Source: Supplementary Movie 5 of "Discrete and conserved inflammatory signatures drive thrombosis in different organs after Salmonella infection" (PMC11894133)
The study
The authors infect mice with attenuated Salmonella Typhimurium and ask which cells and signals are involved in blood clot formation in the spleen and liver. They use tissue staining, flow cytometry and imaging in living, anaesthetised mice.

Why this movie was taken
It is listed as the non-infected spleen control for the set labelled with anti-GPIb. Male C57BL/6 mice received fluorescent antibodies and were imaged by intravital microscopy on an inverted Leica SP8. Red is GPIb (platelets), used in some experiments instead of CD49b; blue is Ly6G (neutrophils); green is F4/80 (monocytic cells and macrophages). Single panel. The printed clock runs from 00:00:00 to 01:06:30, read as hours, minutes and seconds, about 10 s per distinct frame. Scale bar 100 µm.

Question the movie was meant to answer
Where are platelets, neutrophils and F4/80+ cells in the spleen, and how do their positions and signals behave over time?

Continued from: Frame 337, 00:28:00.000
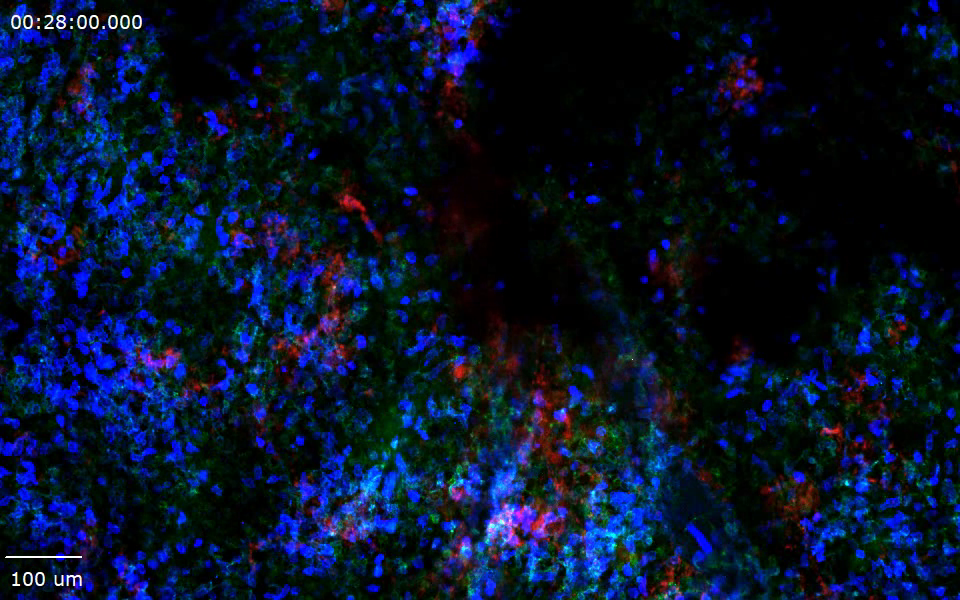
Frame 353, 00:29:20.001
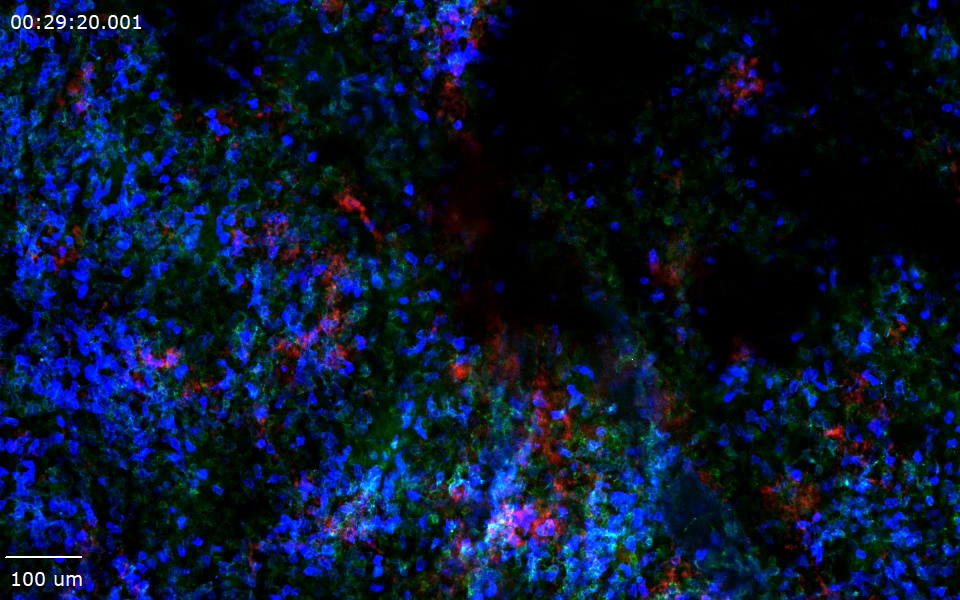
Leukocytes appear to be travelling through the vessel-like band while platelets stay held in the surrounding pulp. The elongated Ly6G+ body in the lower band is gone by 28:10. Another lies at the band's wall at 28:20, a third position about 50 µm farther along is occupied at 28:30, and none is left at 28:40. If the last two views show one cell, it moved at roughly 5 µm/s, far too fast for crawling but compatible with rolling or slow flow; separate cells in transit fit equally well, since none is visible at 28:10. A static cell coming into focus, which I left open at 28:00, is now less likely, and the band is more convincingly a vessel. A compact Ly6G+ body in its lower part stays from 28:40 to 29:00 and could be an arrested cell.

GPIb strengthens at its established sites as the Ly6G-weak mesh fades, then thins as the mesh sharpens after 29:00. This recurring focal exchange, without new sites, indicates retained platelets rather than sudden capture or release. No platelet mass fills the vessel.

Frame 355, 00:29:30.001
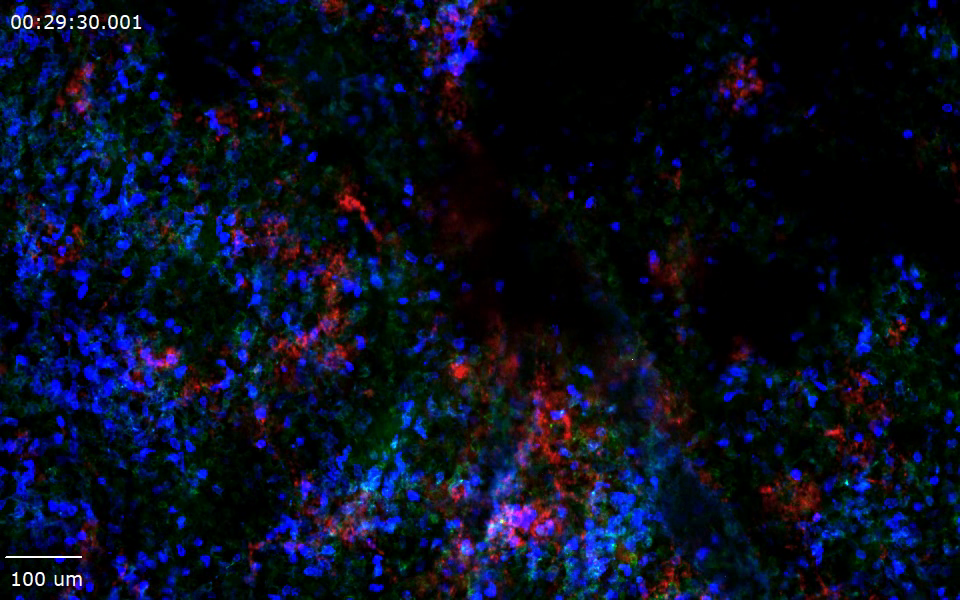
Platelets stay held in the red pulp while the view returns to their depth, so these ten seconds show no new capture. Ly6G-weak, F4/80-associated outlines fade across the left-hand pulp and around the lower neutrophil group, while many strongly Ly6G+ bodies stay put. GPIb becomes clearer in the chain, the central patches and the right-hand pulp, all at established sites. Cells could not leave, nor platelets arrive, so widely this fast, so this is again the focal exchange seen at 27:50.

Within the central strand, GPIb now curves partly around a Ly6G+ body that was already there. Platelets could be lying against a neutrophil in a narrow channel, but overlap in depth remains possible. Nearby, a GPIb ring about 20 µm across, with a dark centre, persists in both frames. It could be a megakaryocyte labelled at its surface, or platelets surrounding an unlabelled cell. No platelet mass fills the vessel-like band.

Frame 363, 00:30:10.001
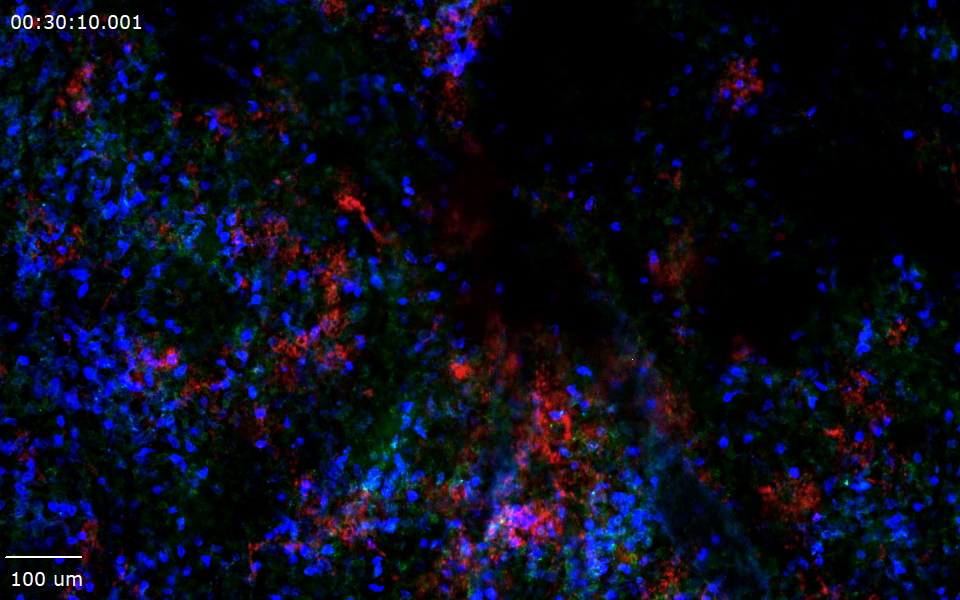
The spleen keeps its platelets and neutrophils in place, and the main change is another focal exchange in the last ten seconds. Ly6G-weak, F4/80-associated outlines stay visible until about 30:00, then fade across the left-hand pulp and lower neutrophil group, while GPIb becomes about a tenth stronger and more granular in the chain and central strand. The sites themselves do not spread, so this shows retained platelets rather than sudden capture.

The neutrophil beside the curved GPIb strand changes outline but stays within a few micrometres, and the strand holds its shape next to it. Forty seconds of shared position fits contact in a narrow channel, although overlap in depth or chance would look the same over so short a time.

The compact GPIb+ body remains distinct. The nearby GPIb ring also persists: its rim strengthens as the mesh fades while its centre stays dark, so it behaves like the other held platelets rather than like the mesh. Platelets around an unlabelled cell or gap, or a surface-labelled megakaryocyte, remain possible. No platelet mass forms in the vessel-like band.

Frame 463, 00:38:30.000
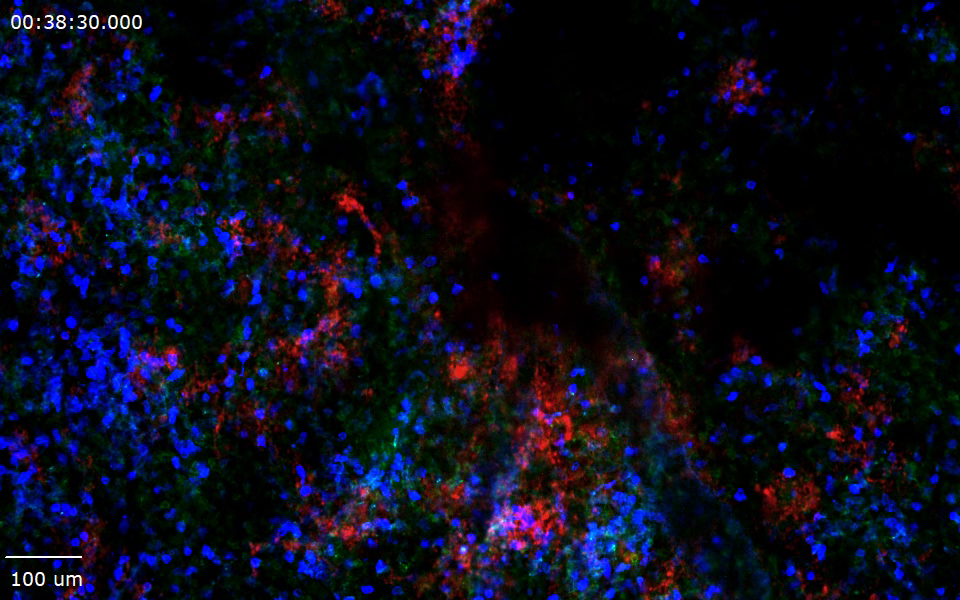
Platelet signal rises steadily across the pulp over eight minutes, at the established sites and around them. The GPIb+ area grows from about 4.2% of the field at 30:50 to 5.1%. The compact body beside the large dark region, the vessel-like band's edge and the patch beyond the band all gain a quarter or more, while the chain between neutrophils and the left-hand patch change little. The isolated strand becomes more continuous at its lower end, and a GPIb streak appears below the nearby chain by 37:00 and strengthens. The mesh fades by only about 10%, so focal drift explains little of this; platelets lodging in narrow channels or continued antibody binding could. No mass fills a vessel.

Neutrophils pack somewhat more closely beside the left-hand platelet patch by 34:20–37:00, but no similar gathering is clear at other platelet sites. One neutrophil near the chain stays stretched, with a thin extension, from about 34:20 to 37:00, as if squeezing through a tight gap.

Elongated Ly6G+ bodies appear singly in the lower vessel-like band at 31:40 and farther up it at 33:00, each gone ten seconds later. This supports repeated leukocyte transit, though not a direction or a single cell's path.

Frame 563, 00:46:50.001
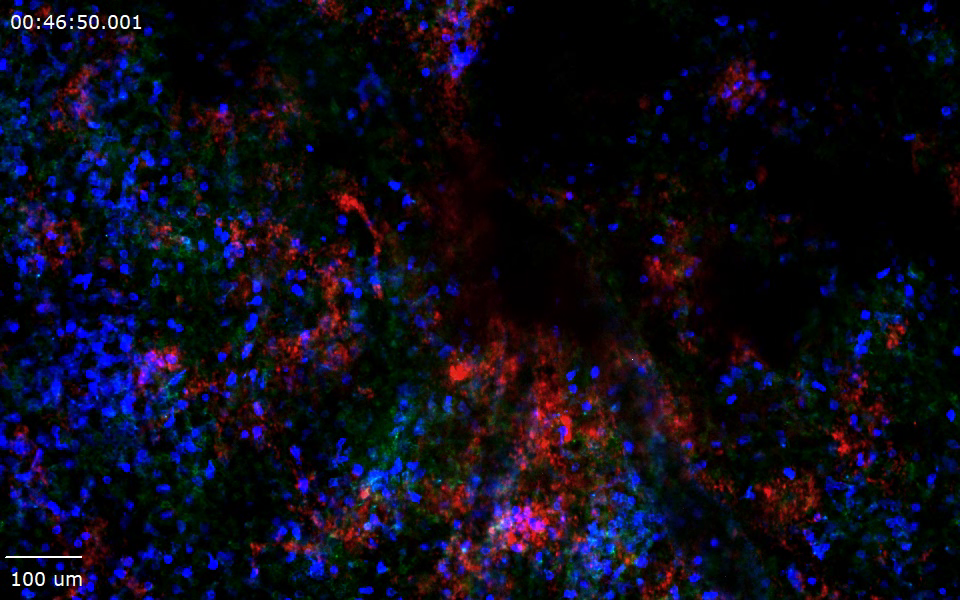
Platelet signal continues to build across the red pulp, while one site shows neutrophils and platelets apparently sharing a narrow channel. The GPIb+ area grows from about 5.1 to 6.1% of the field, with gains of about a quarter at the compact body beside the dark region and along the vessel-like band, while the chain between neutrophils stays almost unchanged. The mesh fades by less than a tenth, so depth change cannot explain most of the gain; platelet capture and continued labelling remain possible.

Near the lower edge of the left-hand pulp, a strongly Ly6G+ body stretches along a thin GPIb strand from about 40:00 to 45:50, in line with a compact one at its lower end. By the end the stretched body has shortened and rounded at the upper end of the same channel, and the compact one has not moved. Neutrophils were probably squeezed in a narrow space beside platelets; lasting contact or overlap in depth would both fit.

Elsewhere, the isolated GPIb strand gains a separate segment beyond its lower end by 43:30, consistent with platelets lodging farther along the same channel. The streak noted at 37:00 strengthens to about 44:00 and then holds. Neutrophils remain packed beside the left-hand platelet patch, and no platelet mass fills a vessel.

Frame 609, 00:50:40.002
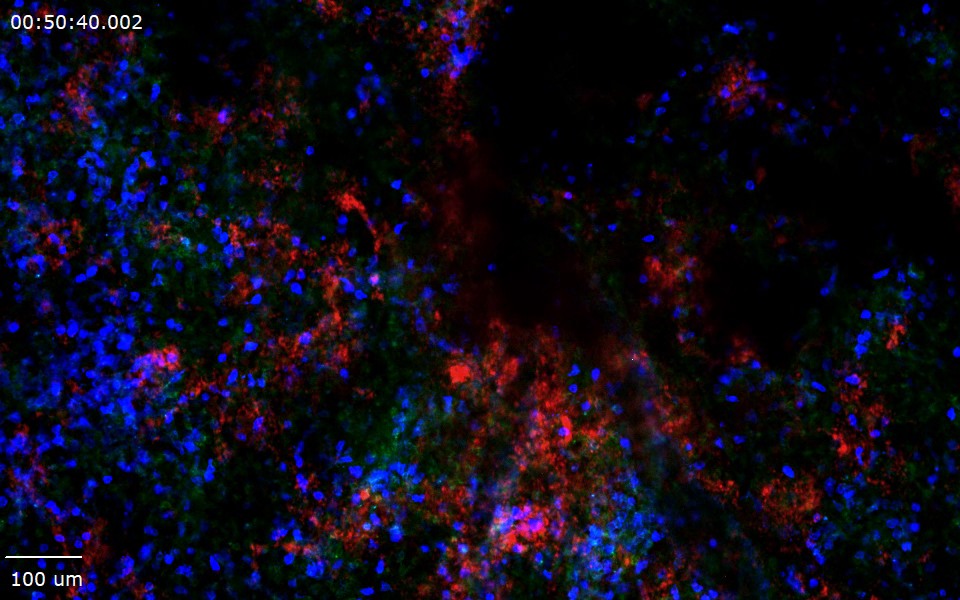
Platelets remain held, their signal still rising by about 8% in under four minutes, and one site holds a cell that may be a neutrophil in contact with platelets. The compact body beside the large dark region and the area next to the left-hand patch gain about a tenth or more, while the mesh fades by only about 5%, so drift is a minor contributor.

Beyond the lower end of the isolated GPIb strand, a Ly6G+ body already borders the separate platelet segment at 46:50. By about 49:20 it is compact with strongly overlapping GPIb, and it stays there to the end, with the remaining platelets of the segment just below it. A neutrophil may have stopped in the same narrow channel, touching or carrying platelets, but stacking in depth would look alike. The segment has not merged with the strand into a longer aggregate.

The patch in the left-hand neutrophil group becomes slightly broader and denser, with Ly6G+ bodies overlapping its edge while those around it rearrange locally; the group does not grow. Modest platelet capture or further labelling is possible. No platelet mass fills a vessel, and F4/80+ cells keep their positions, as expected of resident macrophages.

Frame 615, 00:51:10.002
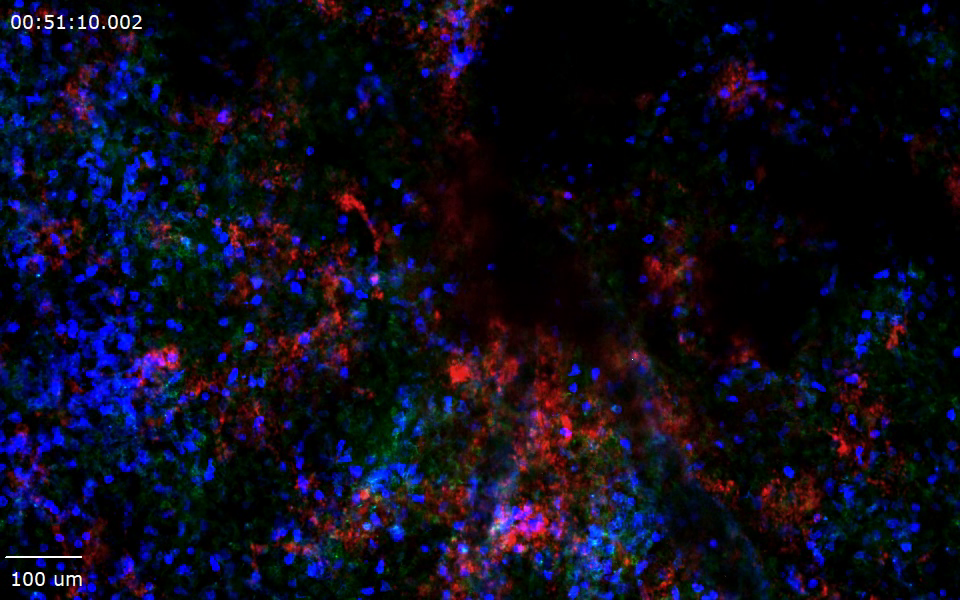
The spleen's platelets and neutrophils hold their arrangement through these 30 seconds, while the view moves again toward the mesh-rich depth of red pulp. Ly6G-weak, F4/80-associated outlines sharpen across the left-hand pulp at 51:00 and partly fade by 51:10. Many more Ly6G+ bodies become evident in the dense left-hand group over the same ten seconds, too quickly and widely for recruitment. GPIb thins somewhat in the central patches and nearby strands without moving, which again points to retained platelets seen at a different depth rather than release.

The left-hand platelet patch changes little through this exchange, and a Ly6G+ body at its edge stays bordered by GPIb throughout. The body with overlapping Ly6G and GPIb at the end of the isolated strand also stays put. Contact or carried platelets remain possible at both sites, but so brief a period cannot establish binding. No platelet mass fills the vessel-like band.

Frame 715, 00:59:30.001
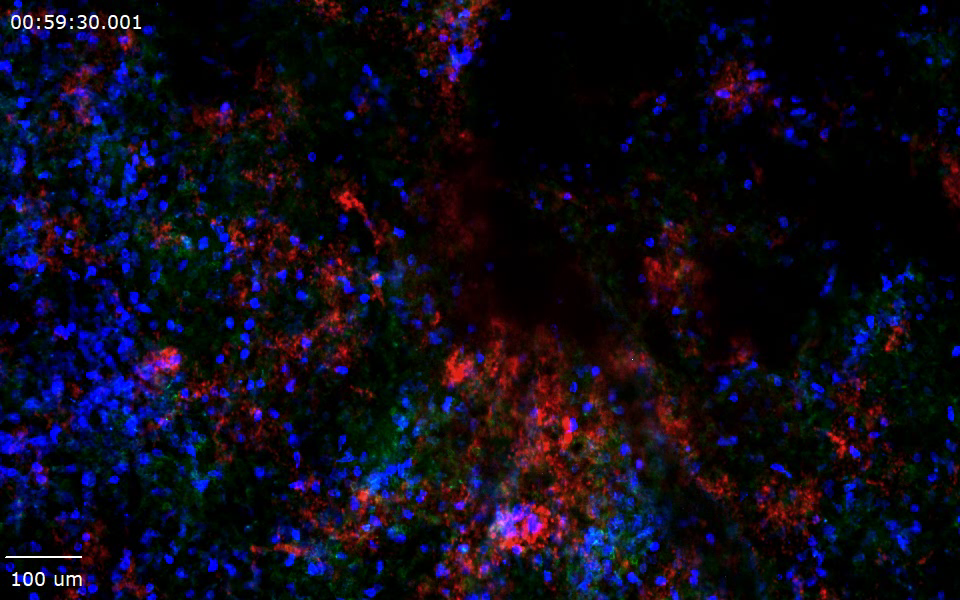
Platelets stay held at the same red pulp sites for another eight minutes, and their signal still rises, but much more slowly than before. The GPIb+ area goes only from about 6.4 to 6.8% of the field, and the chain, the isolated strand and the left-hand patch no longer gain. The left-hand patch keeps a rounded form, roughly 50 µm across, partly surrounding Ly6G+ signal that stays inside it throughout. Such persistence makes chance passing less likely and fits platelets and neutrophils held in one slow-flow pocket, although stacking in depth remains possible. Neutrophils just above the patch become more loosely spaced, mostly by 55:20, while those below stay packed.

The compact GPIb+ body beside the large dark region is an exception: it widens from about 30 to nearly 40 µm, and its outline becomes granular and irregular. Platelets adding to a small aggregate would look like this; a megakaryocyte alone would not be expected to widen steadily.

A thin Ly6G+ streak, over 90 µm long, crosses the upper pulp at 54:00, along the same path as earlier streaks, and elongated bodies cross the vessel-like band at 53:30, 53:50 and 54:10. Neutrophils are probably in rapid transit through two perfused vessels, smeared during scanning. No platelet mass fills either.

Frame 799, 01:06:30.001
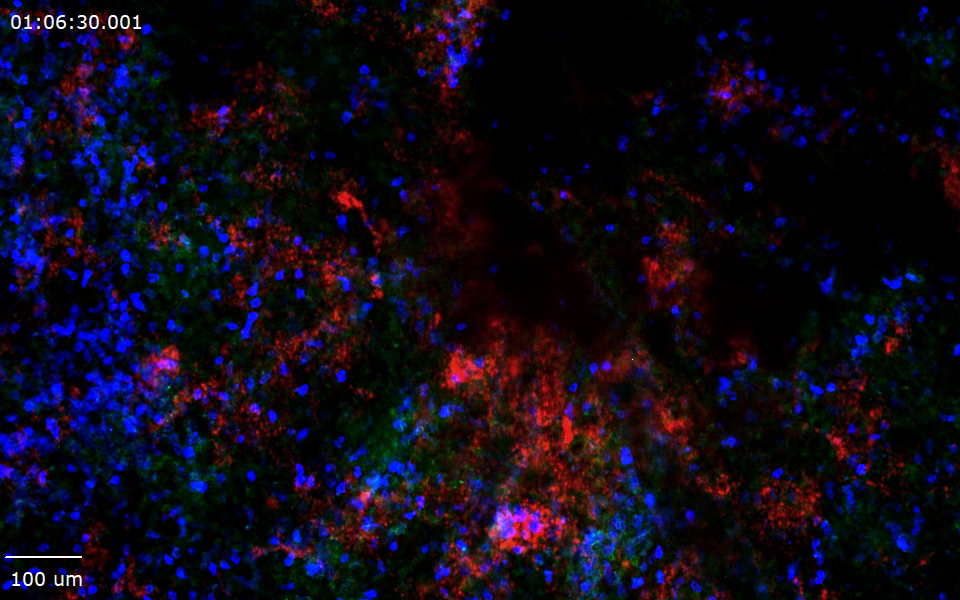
Platelet signal has nearly levelled off, and platelets end the recording held at the same red pulp sites with no visibly filled vessel. The GPIb+ area stays near 7% of the field for most of these seven minutes. Two places still gain: the once compact body beside the large dark region widens to about 50 µm, with a Ly6G+ body at its edge from about 01:03:00, and a thin GPIb trail below the left-hand patch thickens and persists to the end. The left-hand patch loses only a little of its fringe while still enclosing Ly6G+ signal. Gains at a few sites during a general plateau fit local platelet capture better than uniform labelling, although depth shifts remain possible.

Neutrophils mostly stay where they are. Just above the central GPIb chain, two Ly6G+ bodies meet at about 01:02:50 and then form a stretched outline to the end, so this is probably two touching neutrophils. Discrete Ly6G+ bodies also persist within the lower GPIb patch, so close association occurs at a few sites without general convergence.

Over 66 minutes the GPIb+ area has grown about tenfold. This fits progressive pooling or loose local aggregation, partly perhaps continued antibody binding; small stable aggregates cannot be separated from pooling without fibrin or activation markers.

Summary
The spleen's red pulp slows blood in a meshwork where macrophages filter it, neutrophils patrol and platelets can pool. At 00:00:00, GPIb+ platelets form sparse clumps and strands among abundant Ly6G+ neutrophils and an F4/80+ network. These sites persist, so platelets are held rather than washing through, and their signal builds almost continuously: the GPIb+ area grows from about 0.7% of the field to 2.4% by 00:16:40, 5.1% at 00:38:30 and 7.0% at 01:06:30, slowing after about 00:51. Early gain is mostly within or beside the first sites; later a broad, granular area fills the central lower pulp. Around 00:17, 00:27–00:30 and 00:51, GPIb and the weakly Ly6G+ mesh change oppositely within seconds, showing that depth affects both. Those jumps alter GPIb far less than the mesh, so focal drift explains little of the slow gain; platelet capture and continued antibody binding remain. F4/80 and Ly6G fade overall, through drift or bleaching. Most neutrophils barely move and do not converge on platelets, while others pass within seconds through the vessel-like band and a second vessel in the upper pulp. No solid platelet mass visibly fills a vessel.

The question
The movie answers much of this. Platelets occupy patches and strands in the pulp, some beside or around neutrophils; neutrophils lie singly and in groups; F4/80+ cells form the network between them (00:00:00, 00:17:20). Platelet sites persist while their signal spreads (00:27:50, 00:38:30, 01:06:30). Ly6G+ bodies overlap GPIb only about as often as expected by chance, with at most a slight excess midway, so most proximity needs no attraction. The movie cannot show how much GPIb gain is newly arrived platelets rather than new label, and without fibrin or activation markers it cannot separate pooling from loose aggregates. GPIb also rises in the infected spleen of Movie 6 (about 1.7 to 4.4% of its field by 00:44:30, then a slight fall). If this is the non-infected control, as listed, GPIb accumulation during imaging is not in itself evidence of infection-induced clotting.

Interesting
First, GPIb signal expands about tenfold, probably without infection. Platelets may pool progressively, as the spleen stores a large share of the body's platelets (PMC6927931), or anaesthesia, light exposure or the label may promote retention; some anti-GPIbα antibodies activate mouse platelets (PMC4518313), though the one used here is unknown to me. I am confident of the increase, but not of its cause. A genetic platelet reporter, lower laser dose and fibrin or P-selectin staining would help.

Second, the lower central patch combines GPIb and Ly6G from 00:00:00 to 01:06:30. It could be a slow-flow pocket holding both cell types, or neutrophils carrying platelets. Lasting proximity is clear, binding uncertain. High-resolution stacks, a flow tracer and P-selectin or PSGL-1 blockade would test this.

Third, the compact GPIb+ body beside the large dark region grows steadily, from about 15–20 µm across at 00:27:50 to nearly 30 µm at 00:38:30 and about 50 µm at 01:06:30. That favours a growing platelet aggregate over a single megakaryocyte, although a megakaryocyte with platelets gathering on it remains possible. Nuclear staining, volumetric imaging and a megakaryocyte reporter would distinguish them.

